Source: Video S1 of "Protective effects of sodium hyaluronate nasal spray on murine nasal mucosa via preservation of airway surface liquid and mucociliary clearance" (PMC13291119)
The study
The authors compare a sodium hyaluronate (HA) nasal spray with ordinary 0.9% saline (NS) on the nasal mucosa of female BALB/c mice, in living animals given mugwort allergen and in freshly removed tissue.

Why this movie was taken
It belongs to the ex vivo test of mucosal function. Intact nasal mucosa from mice not given allergen was mounted on a slide, covered with 300 µl of warm saline or HA spray (0.08% high-molecular-weight HA, isotonic, phosphate-buffered), kept at 37 °C and filmed by light microscopy with a high-speed camera at 200×. No stain or fluorescent marker is described; the image is grey transmitted light. Mucus particles and debris naturally present were tracked to measure transport speed. Six clips are shown together: top row NS at 0, 10 and 30 min; bottom row HA at 0, 30 and 60 min after the liquid was added. The rows do not share all time points. No scale bar, and the real-time frame interval is not stated.

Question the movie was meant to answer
How do ciliary beating and the movement of particles at the mucosal surface compare between the two liquids and between time points?

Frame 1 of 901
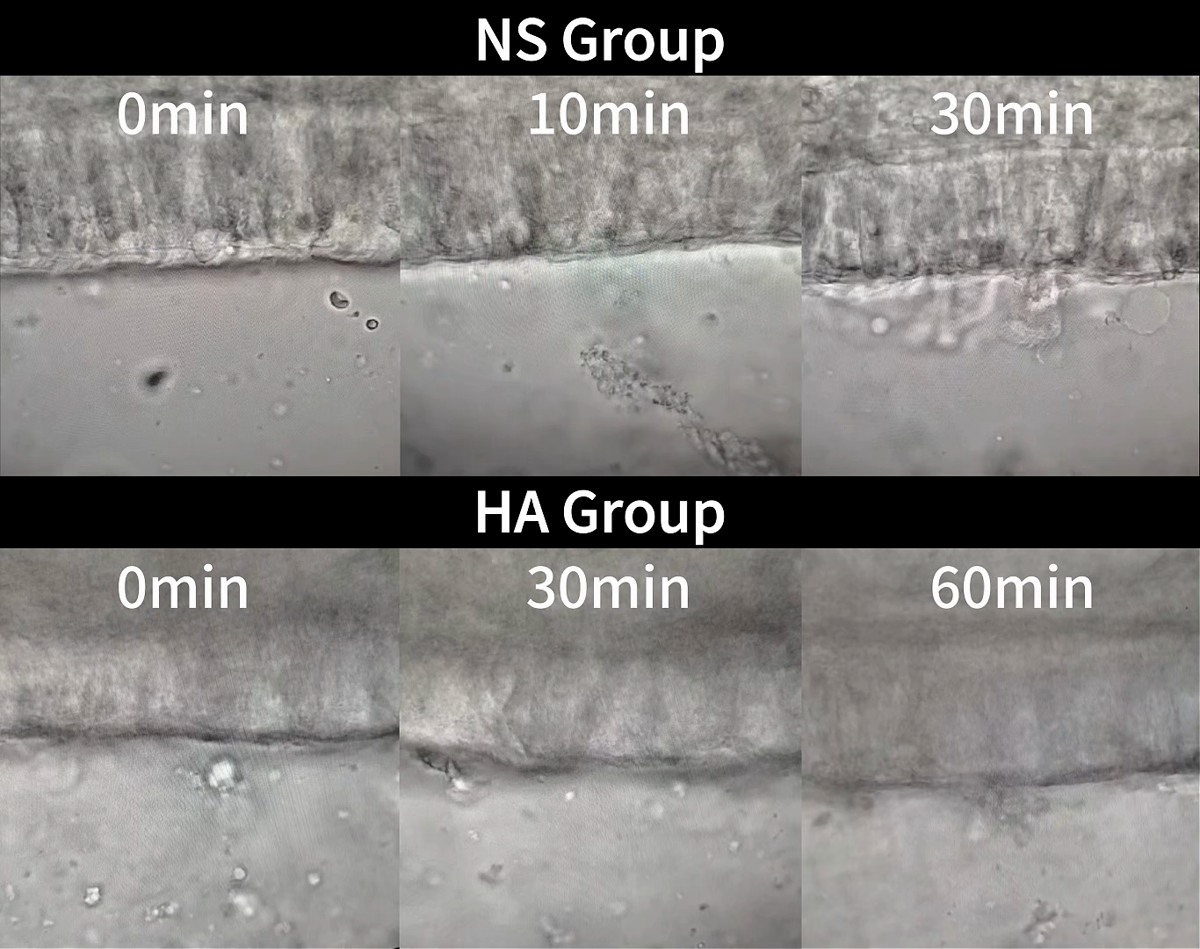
This is mouse nasal mucosa seen edge-on: tall columnar cells stand side by side, visible as vertical striations, with their apical surfaces facing the liquid along a thin border. In airway epithelium generally, ciliated cells carry dense motile cilia there, and dynein motors powered by ATP bend them in coordinated waves. Secretory cells and glands supply the mucus that traps particles, and the beating cilia sweep it away. Normal clearance therefore depends on living cells, suitable ionic and osmotic conditions, and a fluid viscosity the cilia can work against. The experiment asks how long beating and transport persist under saline, which probably dilutes or washes away native mucus, compared with buffered, more viscous HA.

At this moment the epithelium is a continuous sheet in all six clips, and loose particles and clumps lie in the liquid, ready to report flow. In saline at 30 min, pale rounded bulges and a thin-walled sphere sit at the apical surface; these could be swelling or blebbing cells, or released mucus. The HA borders look smoother, with debris close by at 30 and 60 min, although softer focus could hide similar bulges. Individual cilia are not resolved, and a still frame cannot show whether they beat.

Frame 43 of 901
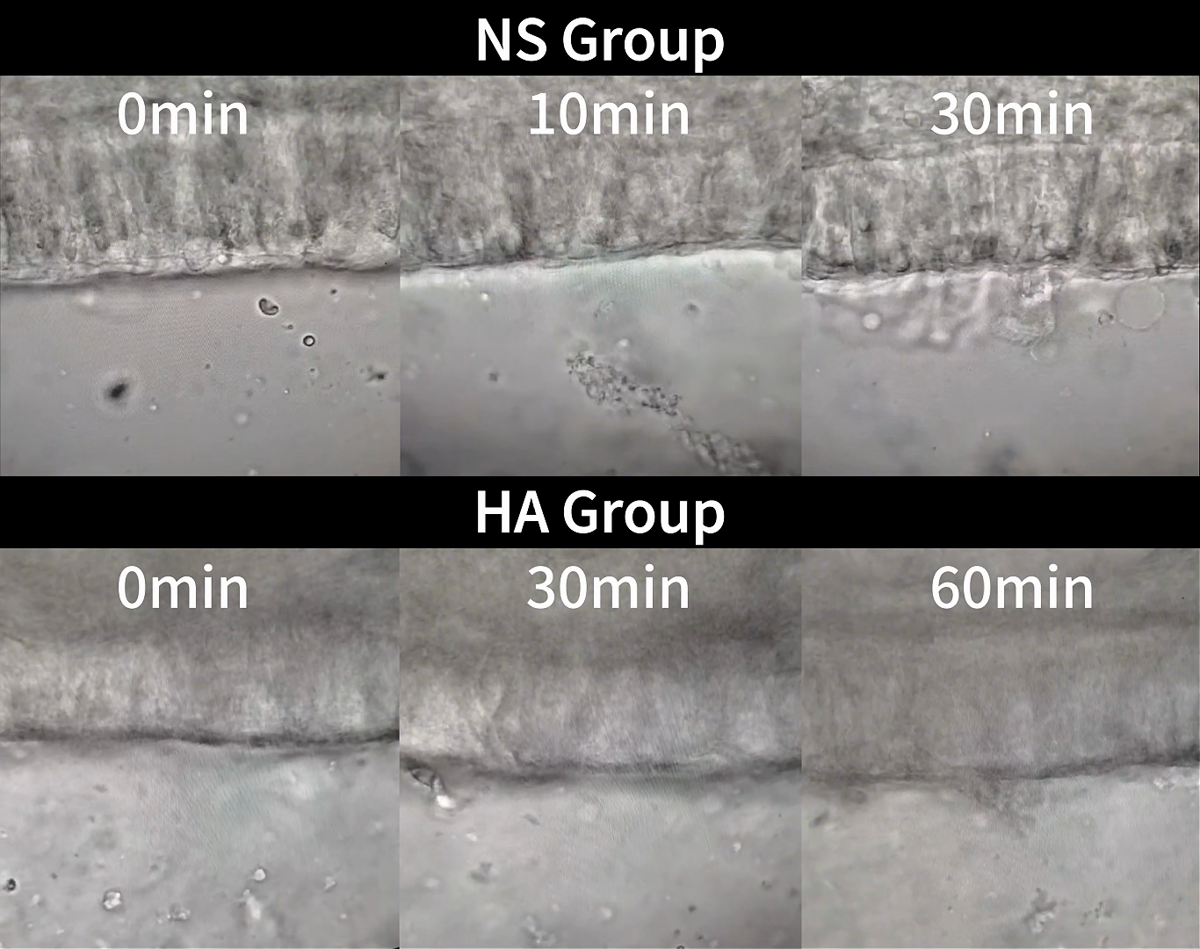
Cilia are probably beating and driving flow in both fresh preparations: the apical border flickers rapidly and locally while the cells behind it stay quiet, and particles nearest the epithelium travel furthest. In saline at 0 min, the two round bodies near the border, perhaps red blood cells freed by dissection, move nearly twice as far as the dark particle deeper in the liquid. In HA at 0 min, the bright clump beside the cells moves about three times as fast as distant debris, then blurs as it leaves the focal plane. Fluid driven from the cell surface would give this gradient; passive bulk drift would not readily do so. The opposite directions probably reflect how each piece was mounted.

At 10 min in saline, specks near the border outpace the large clump, so weaker drive persists. By 30 min the bulges and sphere stay attached, yet the border still ripples. HA at 30 min moves more than it seems to: the tissue slides one way while particles near it advance the other, past debris that stays put at the border. HA at 60 min shows slow creep. Individual cilia are not resolved, so border flicker is the sign of beating; soft focus hides it in HA at 30 min.

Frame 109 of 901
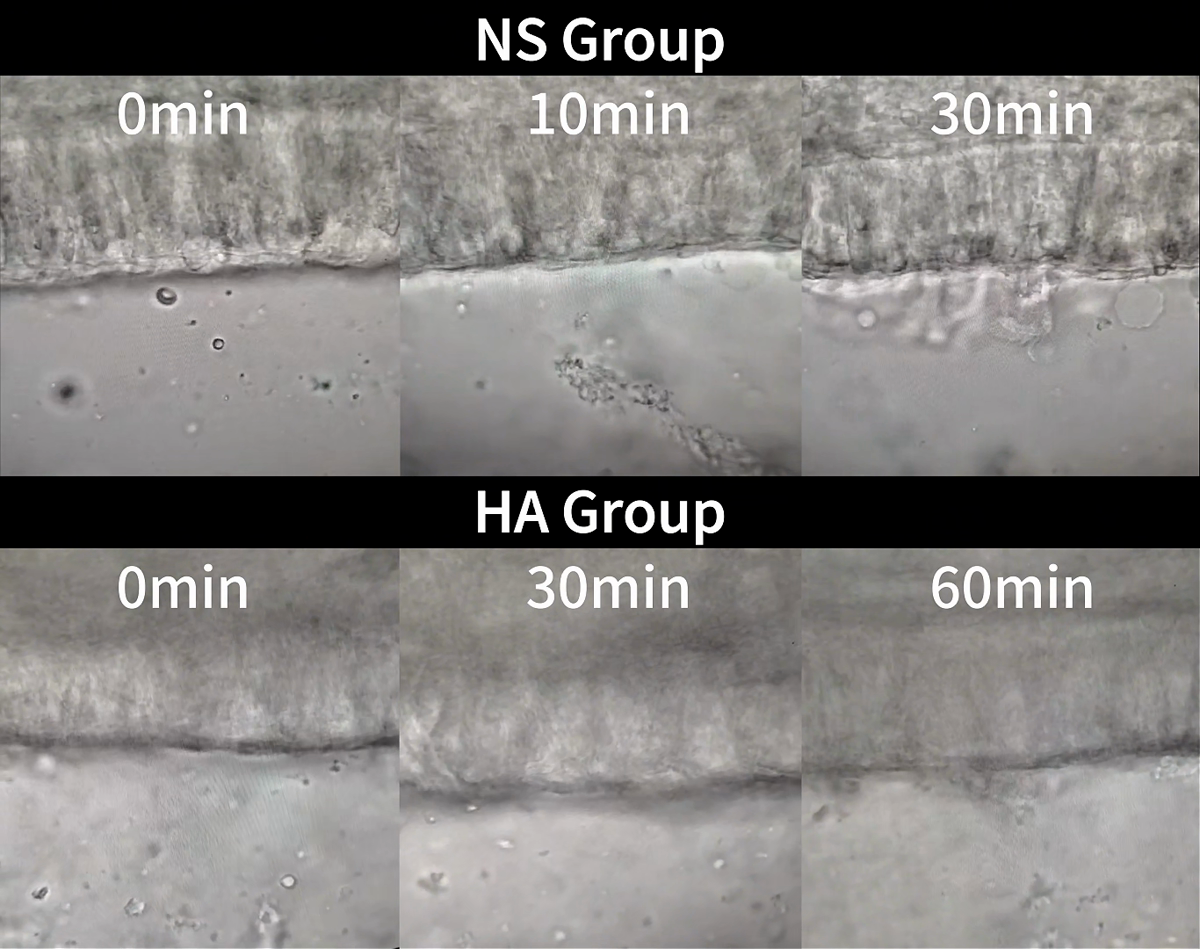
The fresh epithelium in saline keeps driving a steady current along its surface: the round bodies near the border travel about one and a half to two times as far as the dark particle deeper in the liquid. Its apical border flickers about every five frames, as expected of beating cilia, although so fast a rhythm may be undersampled. Fresh HA flickers nearly as fast, about every five or six frames, and carries near-border debris two to three times faster than deep debris.

The older saline clips still beat, but more slowly: about every six or seven frames at 10 min, where the clump creeps on and near-border specks lead it, and about every twelve at 30 min. There the bulges and sphere stay put while free specks only creep, so slow beating now moves little liquid.

In HA at 30 min, the border debris stays tethered while its free end changes pose repeatedly. It leaves view because the whole tissue slides sideways, which is not clearance. Measured against the cells, free particles near the border keep advancing while deeper debris hardly moves, so surface transport continues. In HA at 60 min, specks near the border creep ahead of the deeper clump, and the border flickers slowly, about every eighteen frames.

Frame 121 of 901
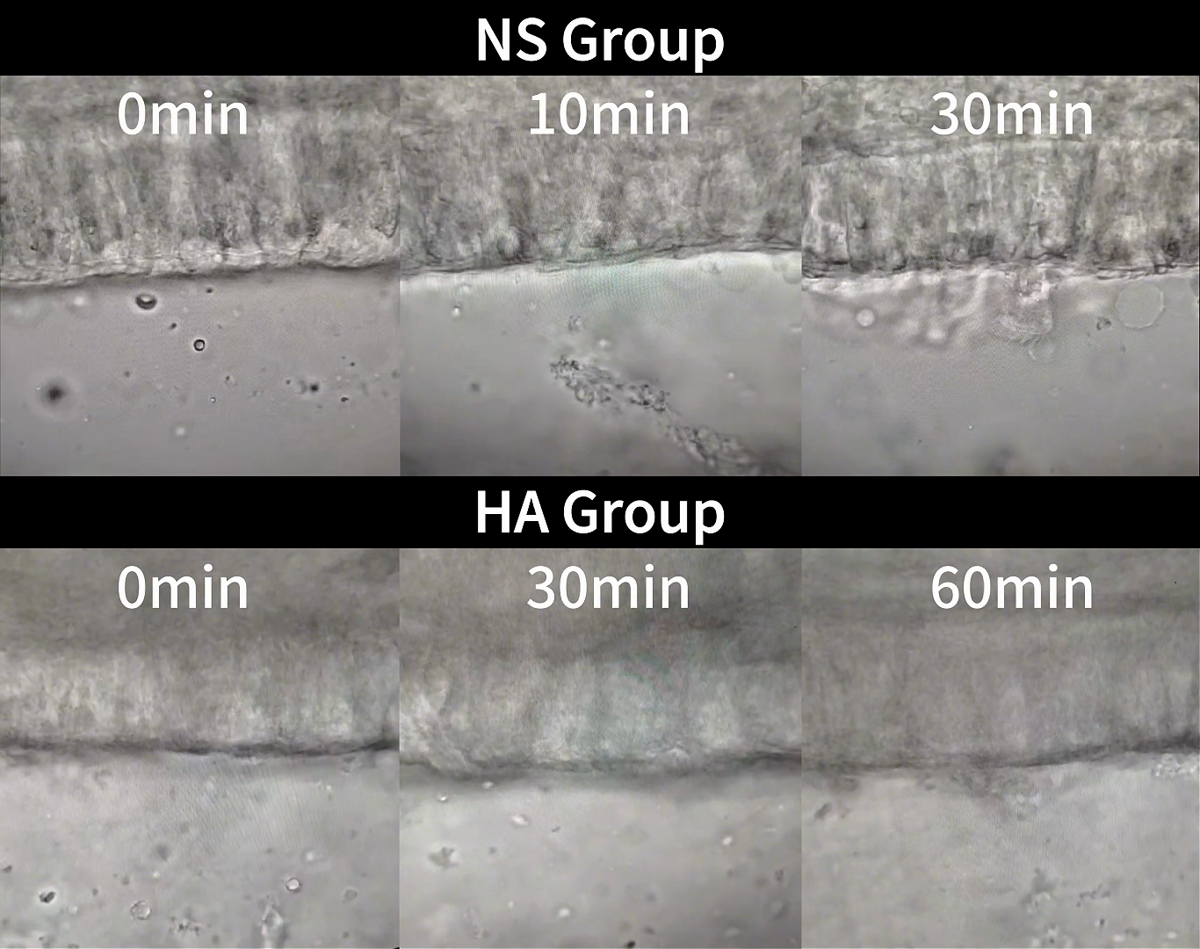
Freshly mounted epithelium in saline still carries liquid along its apical surface, at an apparently steady pace. The round bodies nearest the cells again lead, and the dark particle deeper in the liquid covers about two-thirds of their distance. The gradient is milder than the near twofold difference noted at the start, so some bulk flow may add to ciliary drive.

Fresh HA shows the steeper profile: debris near the border travels more than twice as fast as debris deep in the liquid, as surface pumping would produce. At 10 min in saline, the clump and the specks near the border creep by small amounts over this short interval. At 30 min the bulges and sphere remain in place, consistent with attachment.

In HA at 30 min, cells and particles jump together partway through because the tissue swings back after its slide. Relative to the cells, particles near the border still advance, so this is sample movement added to real transport. At 60 min, surface debris barely moves in so few frames. The saline and fresh HA borders keep flickering, so beating continues there.

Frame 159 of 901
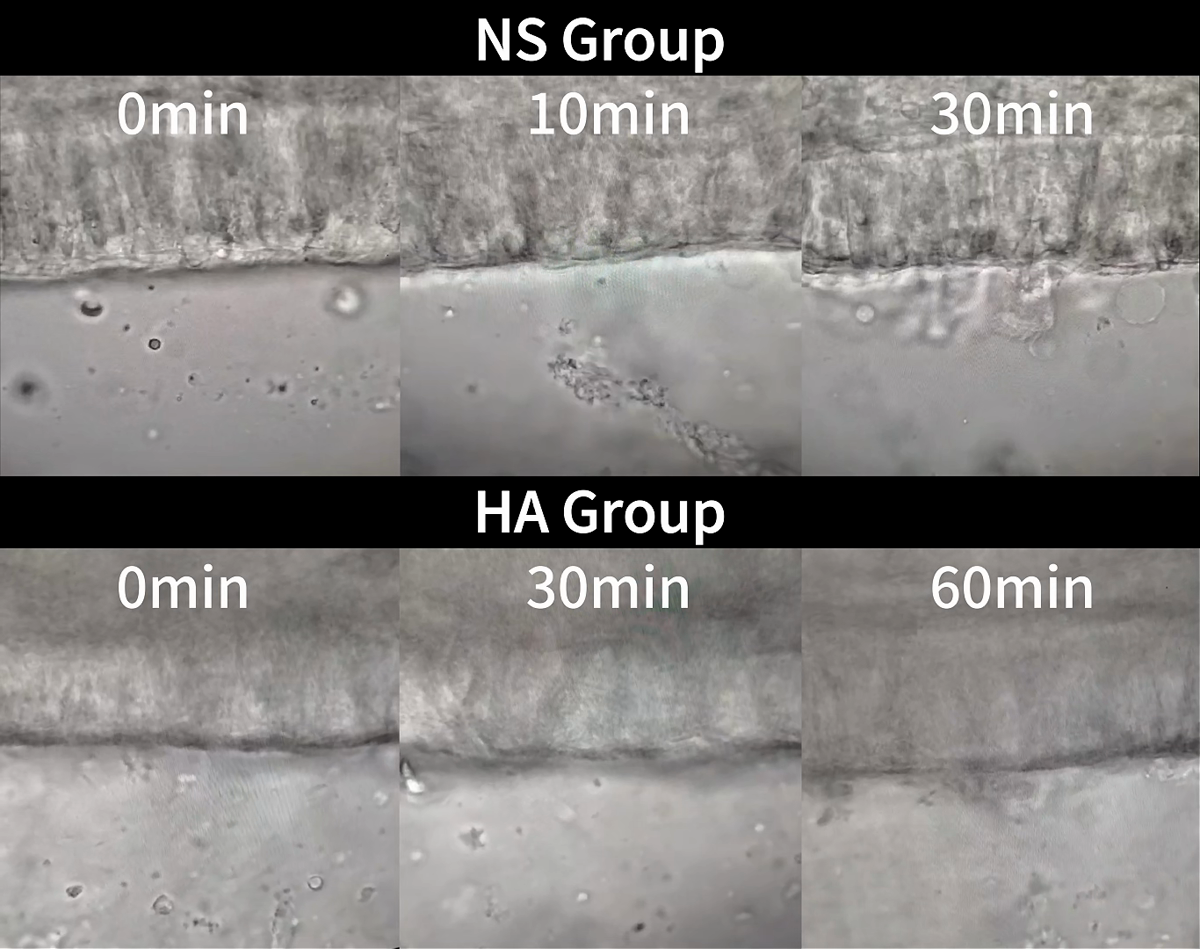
Fresh epithelium in saline still drives the fastest flow next to the cells. The particle closest to the border travels nearly twice as far as the dark one deep in the liquid, with particles at intermediate depths falling between, and a large sphere enters and keeps pace with the leaders. This graded profile supports ciliary pumping. Fresh HA shows the same thing more steeply: granules beside the cells move two to three times as fast as the deep debris, which drifts at a nearly uniform slower pace.

In HA at 30 min, cells and free debris shift together, then both settle, and the bright tethered debris returns to view at the border with its outline slightly changed. Its return confirms that the tissue had moved and the debris had not been cleared. Relative to the cells, free particles near the border advance steadily at roughly a fifth of the fresh HA pace while the deepest debris stays still or slips slightly backwards, so a surface current persists beneath the sample movement.

Saline at 10 min keeps a weaker graded flow, with specks near the border outpacing the clump. Saline at 30 min and HA at 60 min show only slow creep. Border flicker continues in all but the HA 30 min clip, where soft focus still hides it.

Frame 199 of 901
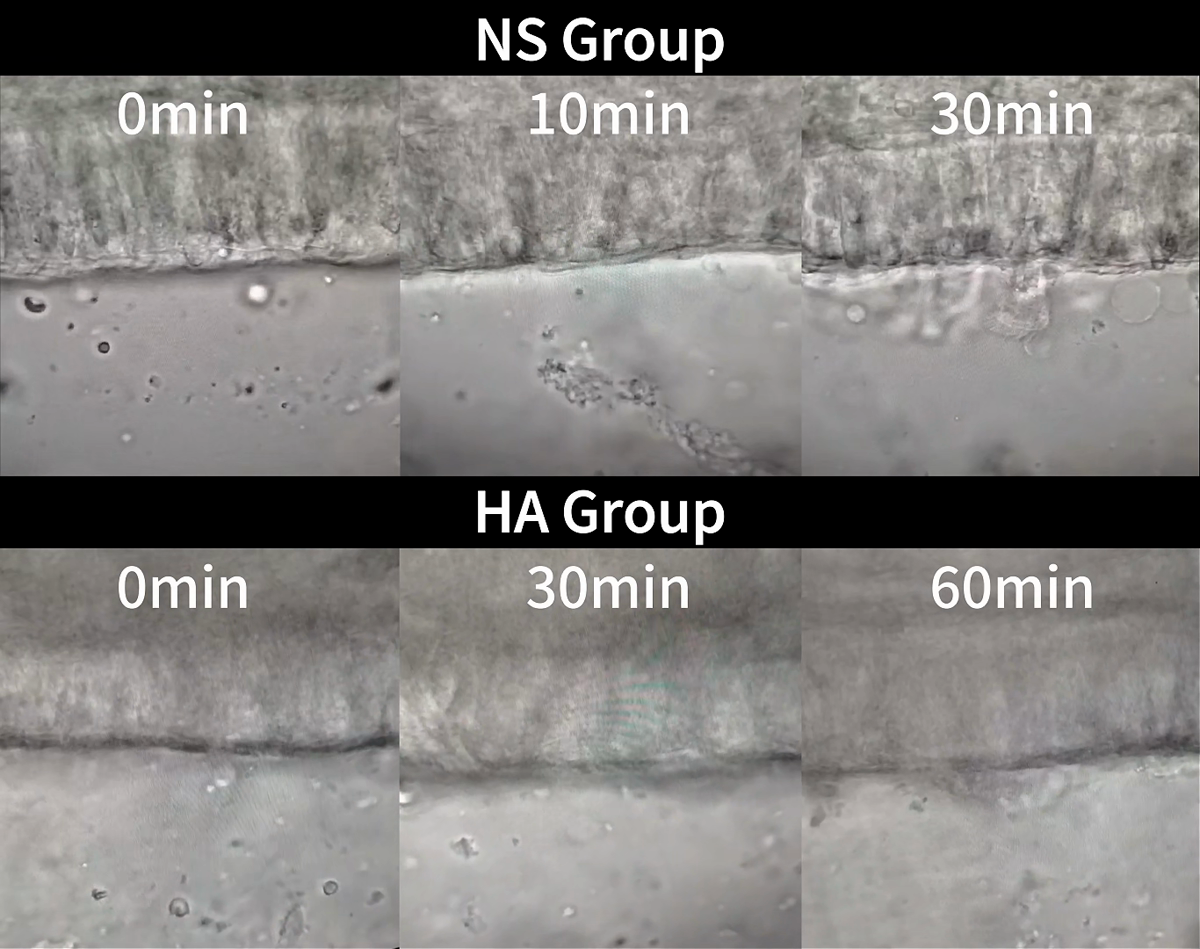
Ciliary pumping stays strong in fresh HA. A clump beside the cells advances steadily along the apical surface, several times farther than debris deeper in the liquid. It also turns and changes outline from a loose cluster to a compact bright rod and then separate granules, as expected of material tumbling in surface shear, although focus changes contribute.

Fresh saline keeps the same pattern: near-border particles travel roughly twice as far as deeper ones, and the large sphere now outruns them all.

Saline at 10 min retains some drive, because specks near the border move about twice as far as the large clump. At 30 min the bulges hardly move. In HA at 30 min the tissue again slides against the flow, but particles near the border advance past the cells while the deepest debris slips slightly back. That opposite motion is hard to explain by bulk drift and favours a current driven from the surface. At 60 min the same gradient survives weakly: some near-border specks move two to three times as fast as deeper debris. Rhythmic flicker continues at the borders in the other five clips but is not yet detectable in HA at 30 min.

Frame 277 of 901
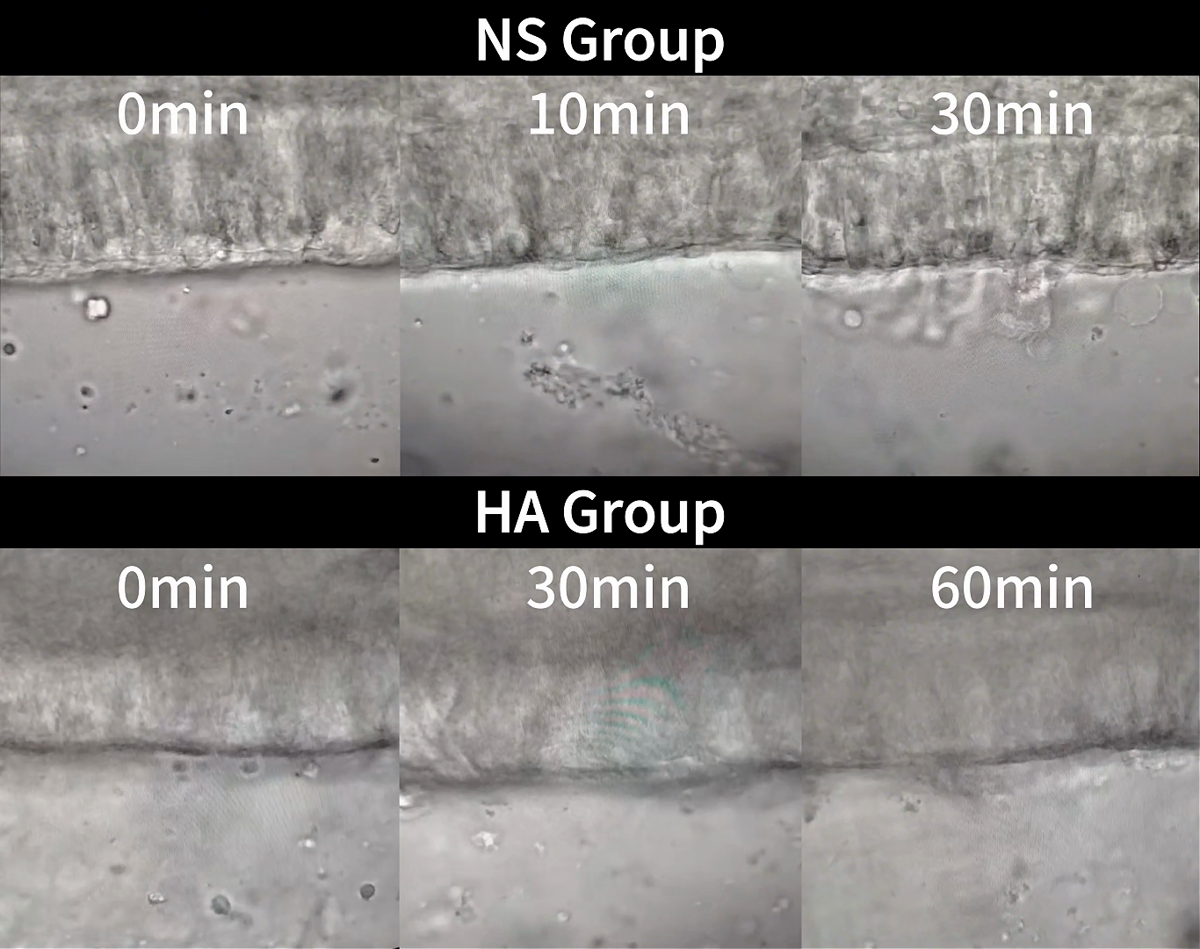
The fresh epithelium in saline keeps up a steady near-surface stream, and the gradient is now clearest. The large sphere beside the cells and a speck closer still travel about one and a half times as far as the mid-depth round particle, and roughly three times as far as the deepest debris. Drag from a ciliated surface would explain this layered flow well.

Fresh HA supports ciliary pumping as well. As the earlier clump leaves view, new dark clumps appear at the border and advance about three times faster than deep debris, so one oddly moving particle no longer carries that conclusion.

At 10 min in saline, small particles again outpace the large clump slightly. At 30 min the bulges hold position, but a faint, out-of-focus dark body appears to slide beneath the border past them, far faster than specks deeper in the liquid, so slow beating still moves some material. In HA at 30 min, specks close to the cells advance well ahead of the larger clump beyond them, while the tethered border debris stays put and the deepest debris is almost still. HA at 60 min keeps a slow surface creep. The HA 30 min border now begins to show a faint flicker, about every seven or eight frames.

